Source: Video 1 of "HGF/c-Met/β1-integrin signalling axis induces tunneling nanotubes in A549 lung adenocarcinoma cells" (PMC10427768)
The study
The authors treat cultured human A549 lung adenocarcinoma cells with hepatocyte growth factor (HGF) and study tunneling nanotubes (TNTs), thin cytoplasmic extensions that connect distant cells. They test which receptors and signalling pathways affect TNT formation and examine what TNTs contain and do.

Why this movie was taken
It is part of the functional description of TNTs in HGF-treated cells. Cells received HGF (100 ng/ml) for 24 h before live imaging on a confocal microscope. This is a single-panel, transmitted-light (DIC) greyscale movie with no fluorescent marker, so vesicles and other contents are seen only by contrast. The caption refers to one TNT; it is most likely the long thin strand joining the upper and lower cells, but there is no label on it in the two frames seen. Images were taken at 1 min intervals; a clock at top left starts at 00:00:00 and is partly cut off in the last frame, which also has black borders. There are 44 frames. Scale bar 20 µm.

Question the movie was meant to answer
Does any material move along the TNT between the connected cells, and if so, how and in which direction?

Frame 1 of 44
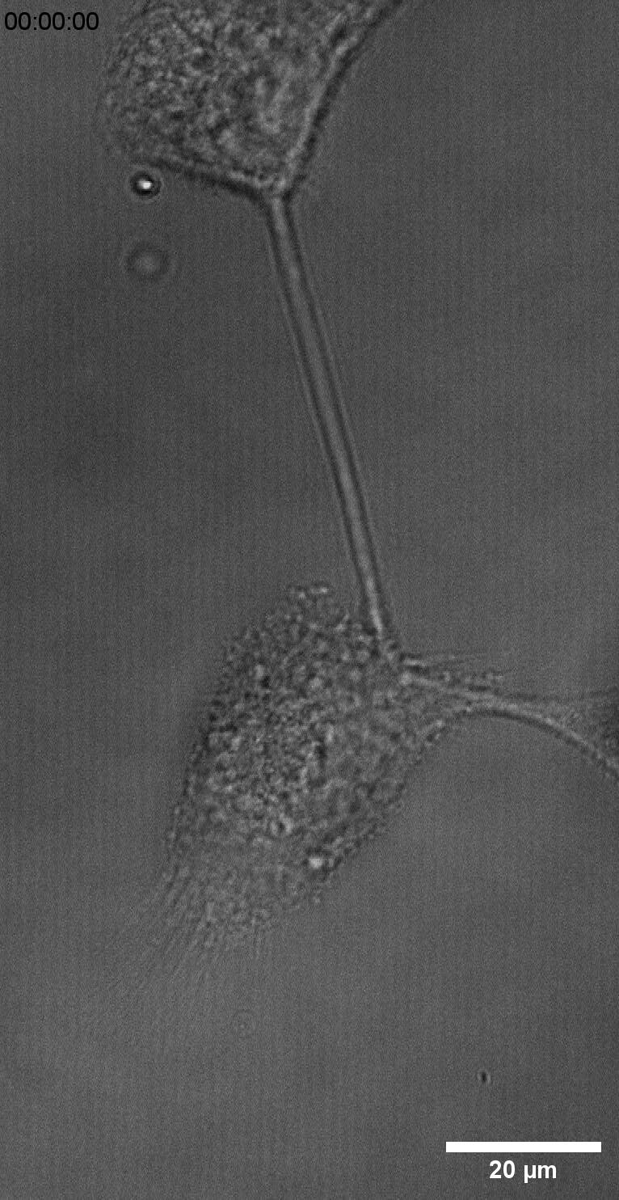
Two A549 lung adenocarcinoma cells are joined by a long, straight process, probably the TNT of interest, about 60 µm from cell to cell. HGF acts through the receptor tyrosine kinase MET, which in epithelial cancer cells drives actin remodelling, scattering and protrusion. In other work, TNTs arise when a protrusion reaches a neighbour or when touching cells move apart and keep a strand between them; this frame cannot say which happened here. TNTs are built on F-actin, and thicker ones often also hold microtubules, so myosins, kinesins or dynein could haul vesicles and organelles along them. The movie asks whether cargo does travel, and which way.

At the start the bridge is intact and probably under tension: it runs without sagging, and the upper cell's margin is drawn into a corner with inward-curving edges where the bridge leaves. It looks roughly 2 to 3 µm wide, although diffraction at its edges inflates that, so it is broad enough to suggest microtubules inside (thick nanotubes, above about 0.7 µm, carry them in macrophages; PMC11011538). Its shaft is nearly uniform, except that its core is brighter over the last 8 to 10 µm above the lower cell, where granular material may already be gathering. Both cell bodies are packed with granules that could supply cargo. The lower cell is well spread, with fine adhesive fibres at its far end and another process extending sideways. Whether the cytoplasm is continuous at both ends cannot be judged yet.

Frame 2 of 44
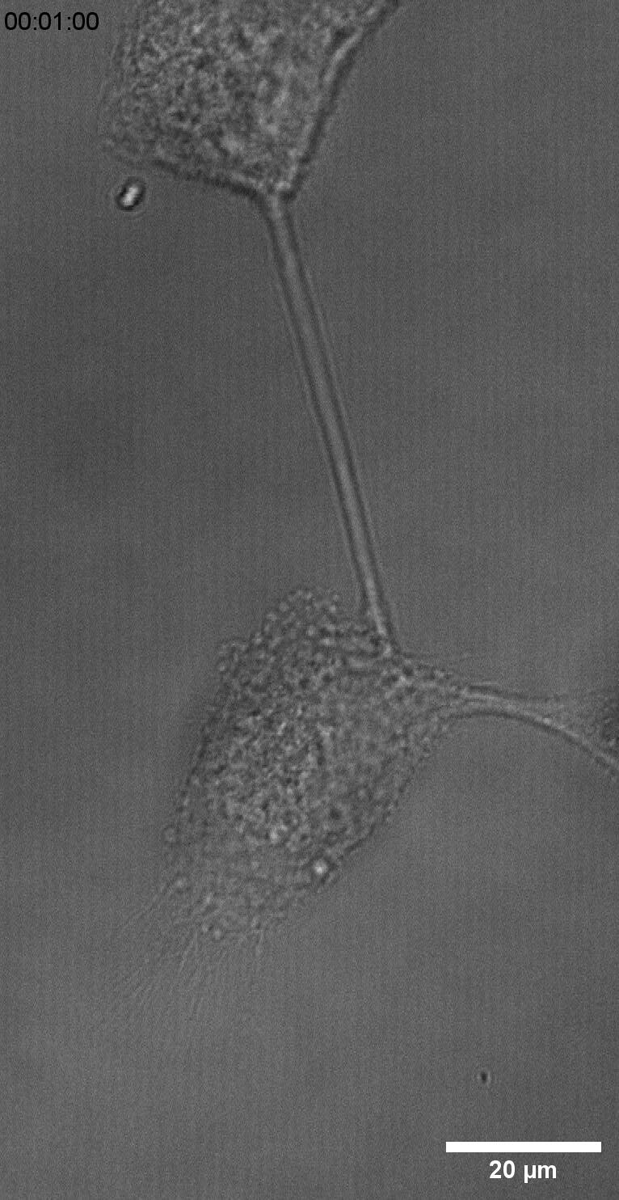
The lower cell is remodelling its edges while the bridge stays the same. Over this minute its far margin becomes more scalloped, and the fine fibres there stand out as separate threads still reaching the substrate. These look like retraction fibres, left where adhesions hold while the edge is pulled back, probably by actomyosin contraction. A slight focus change could explain some of the added clarity. The base of its sideways process also narrows and loses some of the fine filaments beside it, while small rounded bulges reshape the margin to the left of the bridge. Such restless edges fit a motile, HGF-stimulated cell, but without an untreated cell here they cannot be credited to HGF.

The TNT keeps its length, straightness and attachment at both cells, so this remodelling has not visibly slackened or stretched it. The bright core at its lower base persists in the same place and the rest of the shaft holds no swelling or granule, so nothing is yet seen to travel, although one-minute sampling could miss a fast vesicle.

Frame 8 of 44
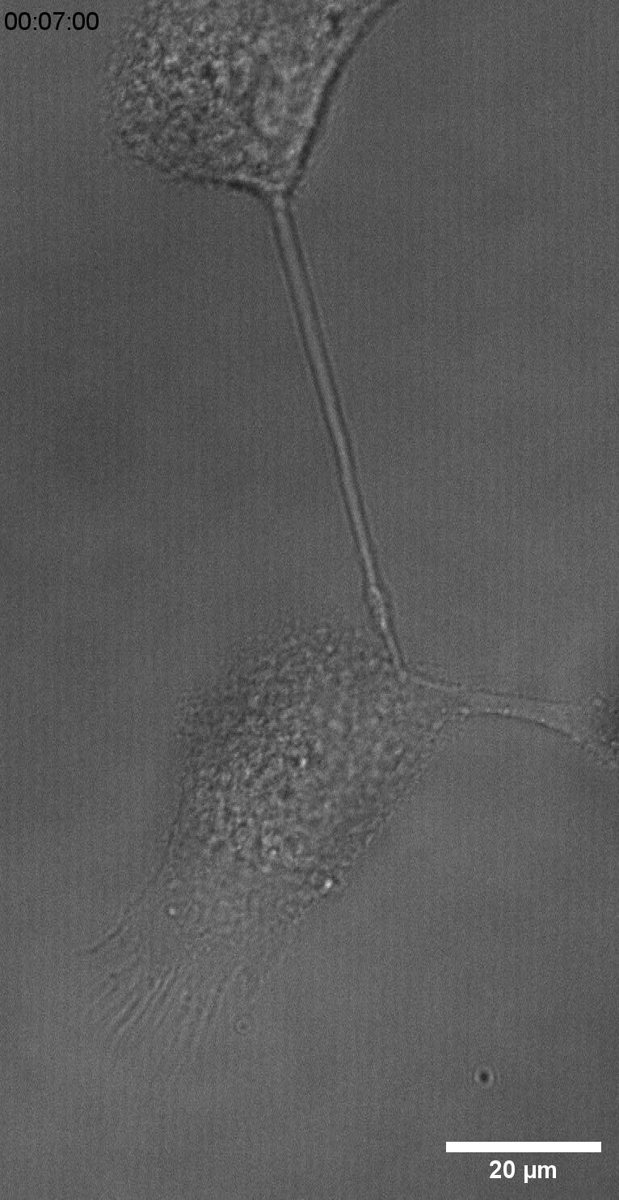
The lower cell's end of the TNT is being drawn away from the upper cell, and the TNT lengthens with it. The attachment retreats about 3 to 4 µm over these six minutes and sharpens into a corner shared with the sideways process. The cell's bridge-side margin hardly moves until the last minute, when it suddenly looks drawn back and smooth; the focus changes in the same minute, so that retreat is not secure. The strand also looks narrower, which fits stretching or the same focus change.

Granular material now sits inside or on the TNT near the lower cell. From the third minute onward compact granules and a small bulge line its lower base, at first continuous with the granular edge of the cell; by the last two frames they form a distinct swelling, centred roughly 9 µm from the cell, with thinner strand behind it. The swelling has barely moved while the base withdrew from it. It could be cargo that entered from the lower cell, or cytoplasm left behind as the base was drawn out. Only continued movement along the strand would favour transport, so no direction can be assigned yet.

The fibres at the cell's far end now reach slightly farther outward, so my retraction-fibre reading is weakened; they may instead be protrusions at an advancing edge.

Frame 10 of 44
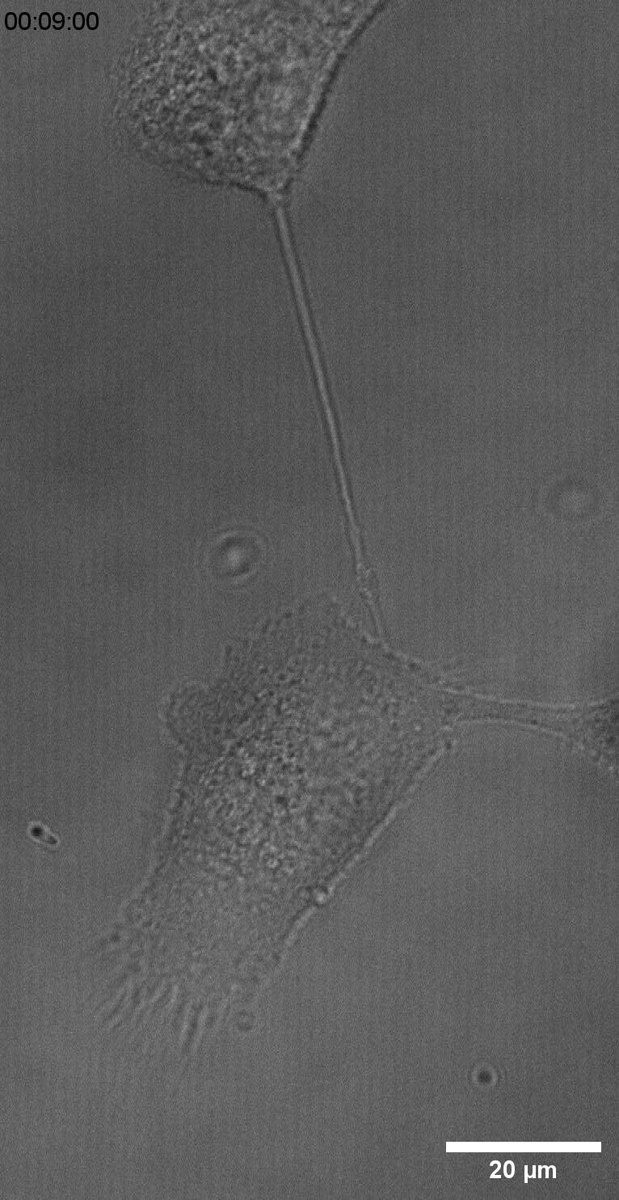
The swelling now begins to move along the TNT toward the upper cell. It first resolves into two compact granules, which suggests real contents, and then becomes irregular, ending about 3 to 4 µm closer to the upper cell. In the first of these two minutes it gains about 2 µm while the strand's lower attachment shifts by no more than 1 µm, so the material is probably moving along the strand rather than being carried by its base. Two minutes are too few to call it directed transport.

In the last minute the strand seems to meet the lower cell about 4 µm higher. Focus drops toward the substrate at the same time, thinning the strand's outline and bringing out a ruffled cell edge beneath it, so the strand may simply pass above a thin, actin-driven lamella; real shortening is not shown. Running clear of the substrate would be typical of a TNT.

The bridge-side margin is again where it was before its brief apparent withdrawal, so my report of the cell shifting away is weakened, although the attachment's earlier retreat stands. Fine filaments reappear beside the sideways process. A rounded bulge also grows on the cell's flank, perhaps a bleb, which would mean contractile pressure lifting membrane off the cortex.

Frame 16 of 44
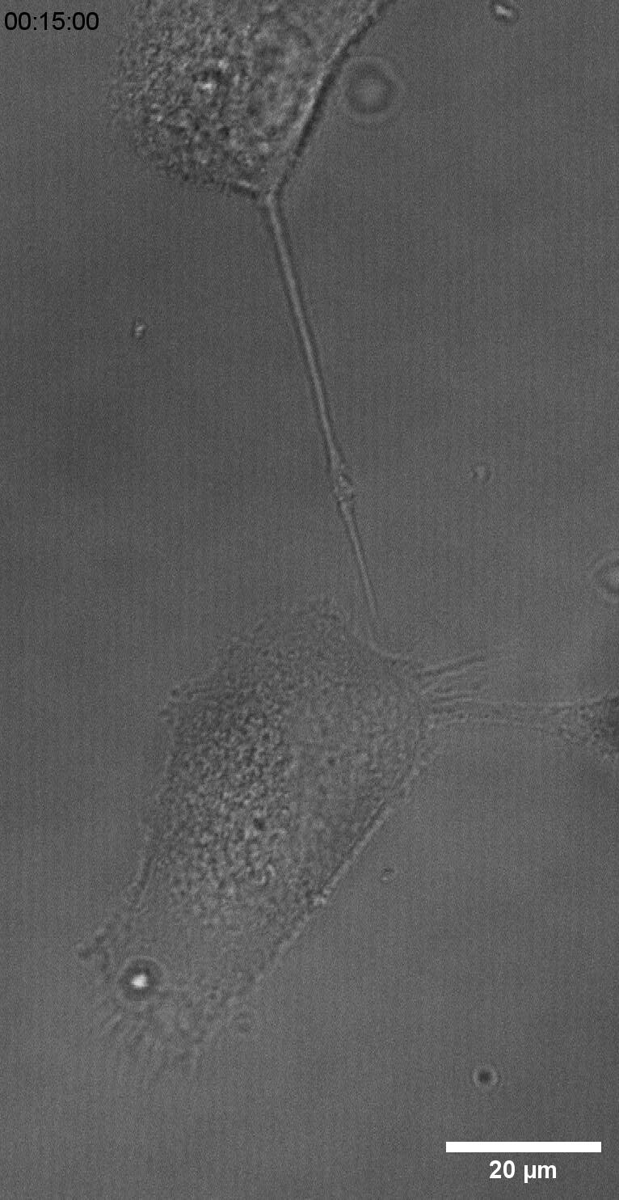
Material now travels along the TNT from the lower cell toward the upper one. The swelling advances about 13 µm in six minutes, fastest at roughly 3 µm/min near the start and then slowing to 1 to 2 µm/min. Both attachments and the strand's length stay nearly constant, so the swelling moves relative to both ends and is not being carried by its base. The mean speed is far below the speed of continuous kinesin or dynein runs, but it is in the range measured for mitochondria in thick, microtubule-containing TNTs of mesothelioma cells, where the median was about 1.4 µm/min (PMC11035862). Intermittent hauling, drag from cargo wider than the strand, or slow actin-based flow could each hold it back.

The TNT is thinner behind the swelling than ahead of it. A bulky load might leave this, but the upper cell could instead be reeling in a thicker process whose end is the swelling. Bright specks beside the strand resemble drifting debris, so I exclude them as cargo.

The lower cell resorbs its flank bulge, consistent with a bleb, and draws in the corner at its sideways process, leaving finger-like threads, probably retraction fibres or filopodia.

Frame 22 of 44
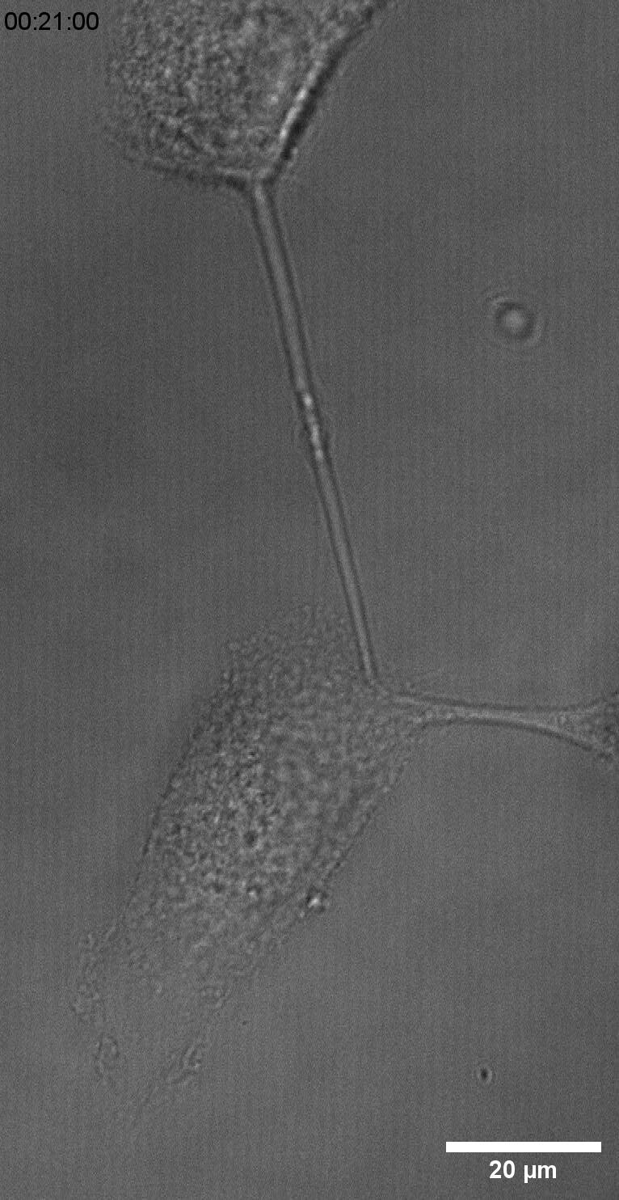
Cargo keeps travelling along the TNT toward the upper cell, but slowly: it advances about 7 µm in six minutes, just over 1 µm/min. Both ends of the strand stay attached and the upper attachment shifts only 1 to 2 µm, so most of the advance is along the bridge. The swelling stretches into a short row of compact, refractile granules with no visible reversal. Several vesicles or organelles may be moving as a loose train. Such slow group movement fits motors that often pause, or slow actin-based flow, and neither can be identified without markers.

The strand behind the cargo now shows two clear edges and remains only somewhat narrower than the part ahead. Because its width fluctuates with focus, I overstated the earlier contrast, which weakens the case for the swelling being the end of a thicker process.

The lower cell's finger-like threads disappear beside its sideways process, which becomes smooth and concave-edged, probably under tension. Its far end becomes narrower and ragged, perhaps a retracting tail.

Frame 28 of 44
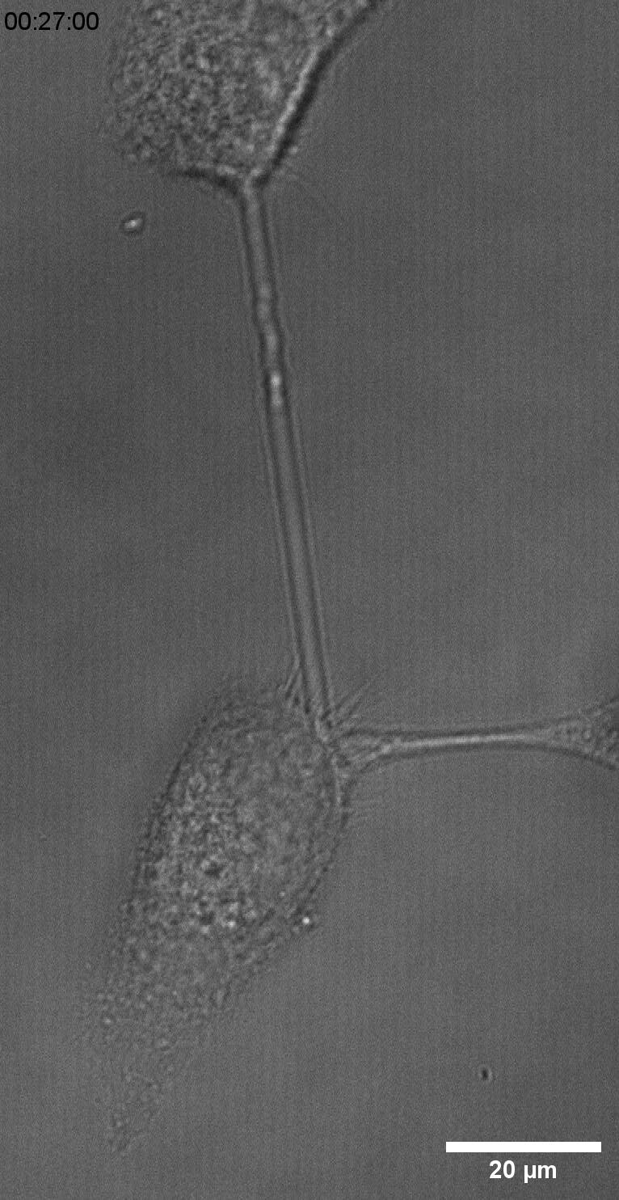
Cargo keeps moving toward the upper cell, but it now behaves as separable items rather than one plug. Two faint bodies at the front of the train gain about 10 µm in six minutes, while the brightest granule behind them gains about 7 µm and slows to just under 1 µm/min over the last three minutes, so the train spreads out. Bulk flow alone would not readily separate items this way; motors that pause independently or local snagging are more likely, although the faint bodies cannot be tracked with certainty.

The lower cell meanwhile contracts. Its TNT-side edge pulls in, increasingly after the first three minutes, leaving fine fibres around the TNT base that are probably retraction fibres, and its sideways process thins as it lengthens. The TNT swings with its attachment and lengthens about 5 µm. Forward cargo movement despite this retreat argues against passive carriage by the base. The strand looks wider behind the cargo, but focus could explain that.

The cell's far tip first extends slightly and then holds, weakening my retracting-tail reading.

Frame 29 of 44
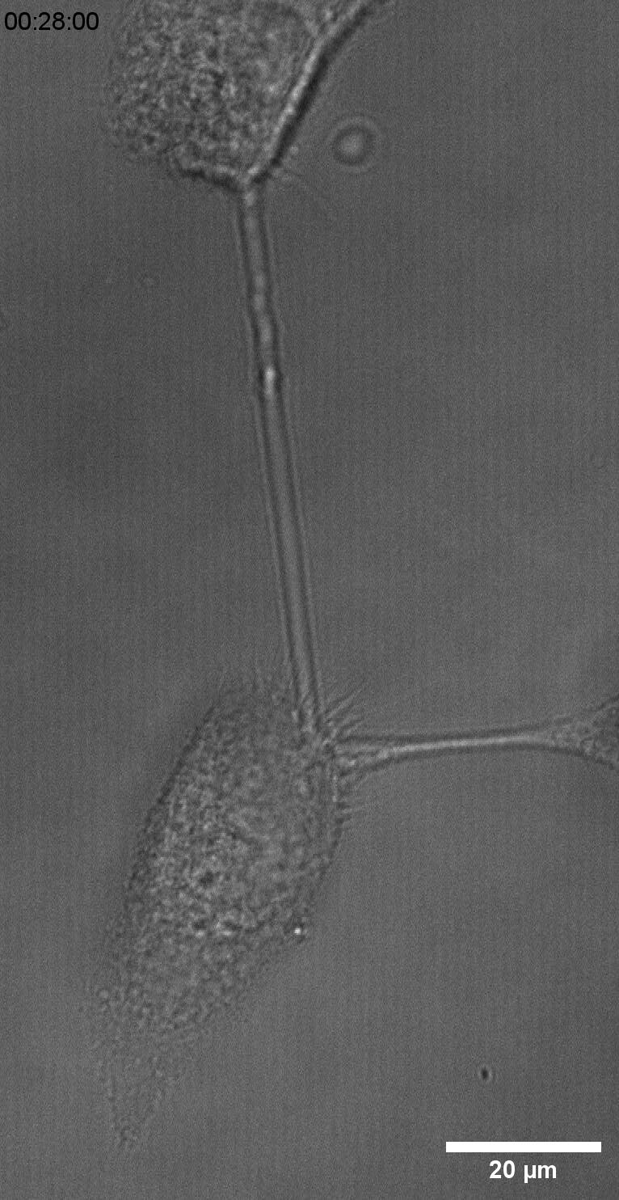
The lower cell keeps drawing in its sides, and the TNT swings with it rather than letting go. The corner where the bridge meets the sideways process shifts 1 to 2 µm away from that process's neighbour, and the adjacent flank retreats by about 1 µm. Short threads now radiate from this edge. Threads that remain as the margin withdraws are probably retraction fibres, held by adhesions while actomyosin pulls the cortex in. Some fainter threads at the TNT-side margin may only have come into focus, and that margin is not clearly retreating now.

The TNT's upper attachment stays put and its length hardly changes, so this minute brings pivoting rather than further stretching. The brightest granule ends up only about 0.5 to 1 µm closer to the upper cell, close to measurement error. It has not reversed, but one interval cannot distinguish slow transport from a pause. The strand ahead remains irregular, consistent with leading cargo still spread along it and not yet visibly delivered.

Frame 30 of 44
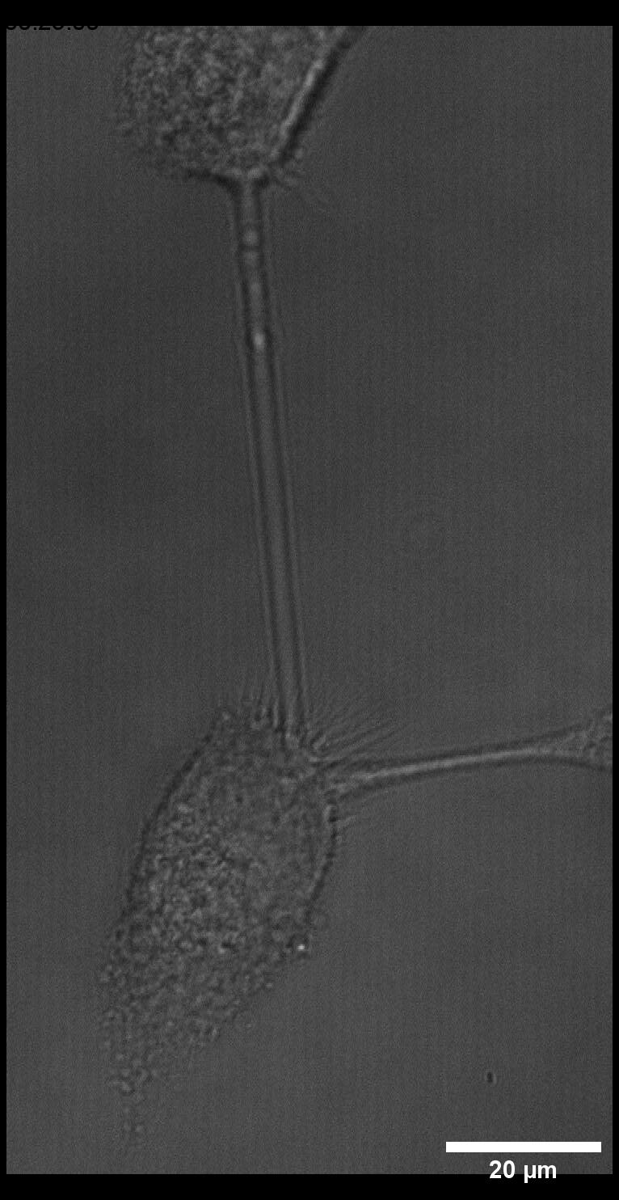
Cargo speeds up toward the upper cell. The brightest granule gains about 4 µm on both attachments while the strand's length hardly changes, so its near-stall in my last note was probably a pause. Two rounded bodies ahead gain slightly more, between 5 and 6 µm, and now sit about 8 to 10 µm from the upper cell. If these are the same bodies seen a minute ago, the whole train surged at once while its spacing opened by only about 1 µm. A shared surge favours loosely linked cargo or slow flow of the strand's cytoplasm or cytoskeleton, and weakens my case for wholly independent motors; the widening argues against one rigid unit. Delivery is not yet visible.

The lower cell withdraws the corner shared by its two bridges. The TNT base shifts about 3 µm away from the sideways process, the two bases separate, and long threads fan out between them. Threads left by a receding edge are probably retraction fibres. The far tip looks beaded, possibly from collapse, but the field was reframed and focus changed, which limits that reading.

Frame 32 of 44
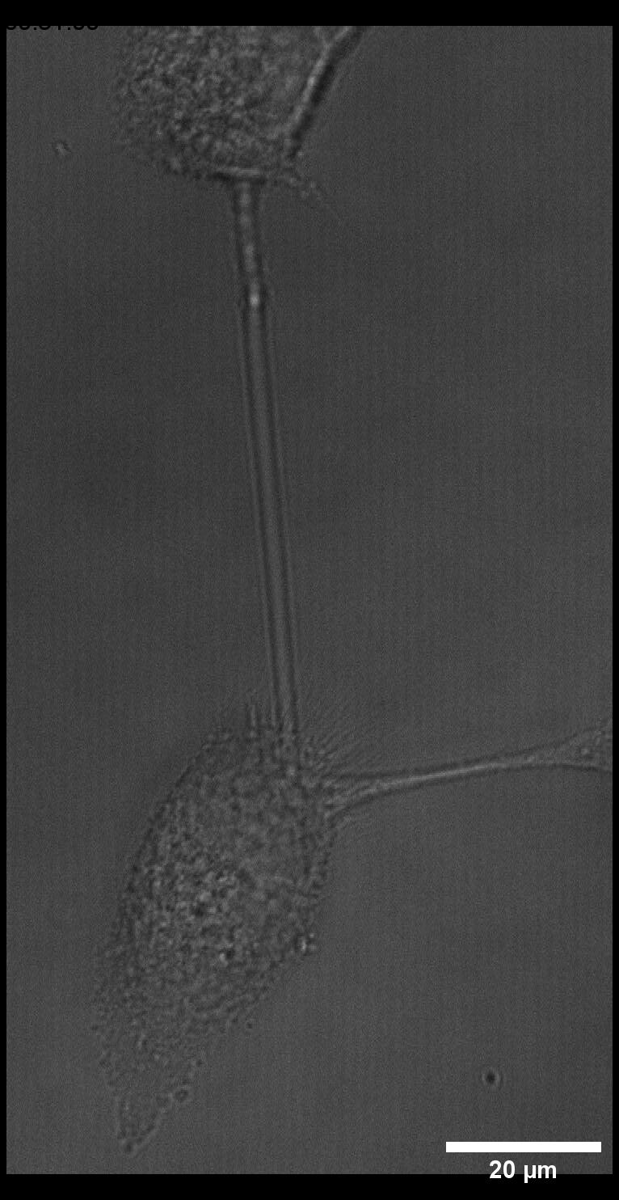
Cargo keeps moving toward the upper cell as one convoy, and its front nears the junction. The brightest granule advances about 5 µm in two nearly equal steps, roughly 2.5 µm/min, while both attachments hold, leaving it about 16 µm from that cell. Three fainter bodies ahead keep pace with it in the first minute and lag by only about half a micrometre in the second, so all move nearly in step. That supports linked cargo or slow flow along the strand's cytoskeleton over independent motors, although motors moving in the same direction could look similar. The two leading bodies are now only about 3 and 6 µm from the upper cell, still inside the strand, so delivery is not yet shown.

The upper cell's edge becomes straighter across the TNT base, and a short process beside it thickens and then looks beaded, perhaps a filopodium or small ruffle. The lower cell's sideways process now roots in several diverging strands, possibly actin bundles spreading the pull. Its far tip again has a clear pointed outline, so the collapse I suggested was probably a focus effect.

